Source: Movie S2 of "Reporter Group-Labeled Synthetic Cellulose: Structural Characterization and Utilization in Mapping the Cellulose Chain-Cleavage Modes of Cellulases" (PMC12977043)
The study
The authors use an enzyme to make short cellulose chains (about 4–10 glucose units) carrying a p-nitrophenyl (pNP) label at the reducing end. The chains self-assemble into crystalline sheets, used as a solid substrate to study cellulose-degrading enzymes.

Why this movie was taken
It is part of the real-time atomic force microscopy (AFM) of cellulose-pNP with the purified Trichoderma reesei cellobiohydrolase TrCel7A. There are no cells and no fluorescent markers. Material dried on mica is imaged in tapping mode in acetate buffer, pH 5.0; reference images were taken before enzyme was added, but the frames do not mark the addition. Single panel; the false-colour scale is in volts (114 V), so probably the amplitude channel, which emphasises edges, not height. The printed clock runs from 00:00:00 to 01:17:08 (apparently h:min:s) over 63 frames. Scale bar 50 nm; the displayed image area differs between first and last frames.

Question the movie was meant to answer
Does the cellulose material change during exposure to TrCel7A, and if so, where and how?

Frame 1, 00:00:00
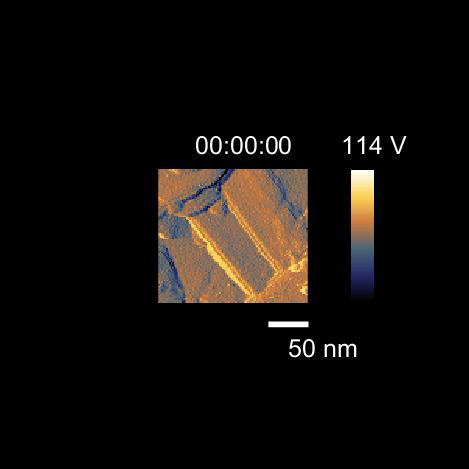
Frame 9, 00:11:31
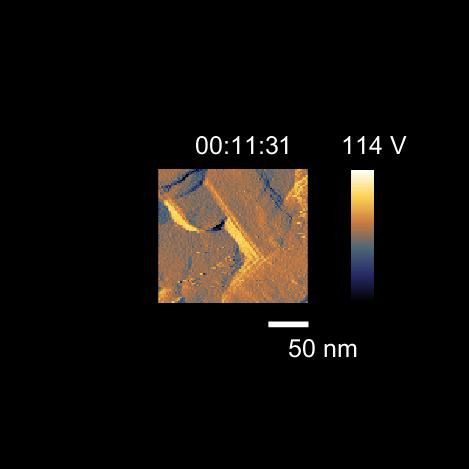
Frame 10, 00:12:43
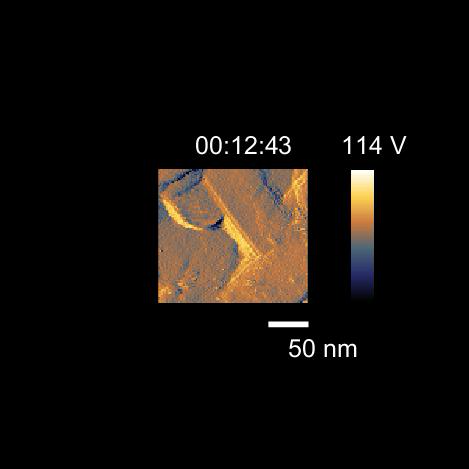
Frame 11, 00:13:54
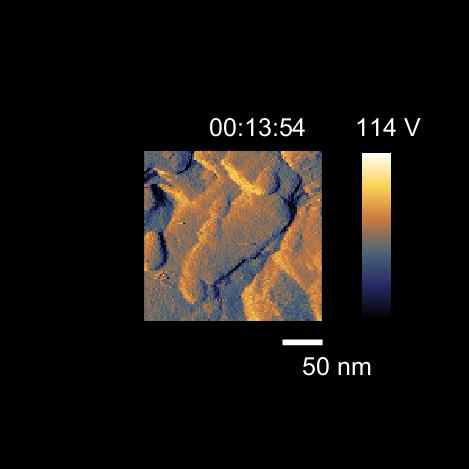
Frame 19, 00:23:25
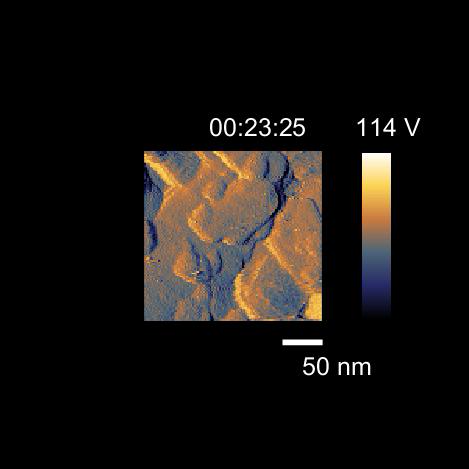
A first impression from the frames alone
Retreat favours edges of one signal polarity, while many opposite-polarity edges hold. Seen: most retreating fronts lie on strongly deflecting, high-signal margins that face the same side of the scan (outer long edge of clip 1, rounded front of clip 2, rim of the terraced stack, corner of the large sheet). Several low-signal margins on the other side stay sharp for many scans, notably the branching boundary beside the tapering strip and the far end of the terraced stack. The notes treat each loss separately and do not compare edge direction across clips. Inference: if the bias is real, a tip that loads edges climbed in one scan direction is the simplest cause. A chemical asymmetry of the crystals is less likely, because crystals of different orientation share the bias. Exceptions exist: the tapering strip recedes from its upper end, and the side flank of the broad sheet holds.

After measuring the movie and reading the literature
Cellulose edges vanish regardless of facing direction
In one recorded field of dissolving cellulose, edges facing left and edges facing right left their place equally often (12.4% each over three scans), so the impression that one side erodes faster did not hold up when all trackable edges were counted.

What cannot be tested comes first. Showing that the AFM tip, and not the enzyme, drives edge loss needs retrace data, a rotated scan and a no-enzyme time-lapse of the same field. None is supplied. What can be tested is whether edges of one signal polarity are lost more often.

In this channel bright edges face left and dark edges face right: particles are bright on the left flank. The five clips are not five tests. Four were matched to crops of Movie S1 and the supplement says all were extracted from it. Everything here is one field under one scan set-up, without an independent replicate.

Only 1 of 4 inspected clips clearly fits the claim. In clip 4 the bright rim of the stack withdraws about 28 nm over frames 39-42 while the dark flank moves about 2 px. The strip in clip 1 has no free dark long side and is lost along its axis. In clip 2 the end of the sheet goes with both rims. In clip 5 the tapering strip shortens from its upper-right, dark-bounded end, although a bright corner front also breaks there.

Counting trackable edges in S1, after matching signal strength, 12.4% of 2763 bright and 12.4% of 3649 dark observations left their place over three scans; over eight scans it was 19.5 and 19.6%. Where one feature had both sides, only the bright side was lost 56 times and only the dark side 64 times.

Some measurements lean towards the claim. Bright edges vanished outright slightly more often, 9.3 vs 8.0%, most clearly in the early frames, 14.7 vs 8.2%. Clips 2, 3 and 4 lean bright within S2, where the overall interval still allows about 6 points. Others lean against it: dark edges were displaced inward more often, 2.6 vs 1.3%, and late in S1 dark edges left more often, 30.8 vs 26.3%. Erasing 15% of bright edges was detected clearly, but shifting 15% was only partly detected at three scans and missed at eight. The null is therefore firm for outright departure and weaker for slow displacement.

A large general polarity bias is not seen in this field. That conspicuous fronts in selected clips created the impression is inference. Why single sheets erode in one direction remains untested; the authors suggest chain orientation or local context. Their paper, the nearest one opened, already reports directional erosion and tip displacement, so only the null count is added. Isolated sheets in Movie S3 look stable by eye, but were not measured and are not used as proof against the tip.

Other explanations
1) Tip loads edges climbed in one scan direction (about 8% as a general bias here). Needed tests (retrace, rotated scan, no enzyme) cannot be run. For: clip 4; the outright-vanish excess; authors state that mobile sheets are displaced by the tip. Against: equal total departure, null pairs, late frames lean dark. A tip effect without direction is not excluded.
2) Chemical or packing asymmetry of single sheets: plausible for individual sheets (about 30%), untested, because crystal axes and chain orientation are not resolved. For: directional loss in Fig 5A.
3) Display or channel asymmetry (about 40% as a contributor): dark edges are more numerous and stronger above threshold (3649 vs 2763; mean 0.188 vs 0.164), so bright and dark fronts are not comparable by eye. Its effect on the first reading is inferred.
4) Slow-axis direction effect: not testable.

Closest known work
Nearest opened: PMC12977043 (source). Same: directional edge erosion and tip displacement in this very recording. Different: no polarity comparison. Left as new: only the null count.
PMC5815216 (opened, keyword passages): real-time AFM of cellulose with an LPMO; recalls earlier work that TrCel7A moves from the reducing end; no scan-direction analysis in the passages returned.
PMC13010264 (opened, keyword passages): time-lapse in situ AFM of bacterial cellulose degradation; no passage on scan direction returned.
PMC12164334 (abstract only, not opened): AFM tip smears dissolving KCl along the fast scan direction; different material.

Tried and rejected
Per-pixel patch matching leaned bright for retreat, but bright advance was higher too, and it was not matched for signal strength; replaced by whole-edge tracking. The first whole-edge run gave mixed small differences: lag 3 retreat bright 4.5 vs dark 6.5%; lag 8 overlap survival bright 85.5 vs dark 83.3%; its synthetic control failed because drift correction probably absorbed the shift. A sparse control was used instead. S1 frames after about 110 were dropped for poor correlation (0.4-0.6). Clip 1 registration is weak (r 0.36-0.54 from frame 4), so no rate is quoted there.

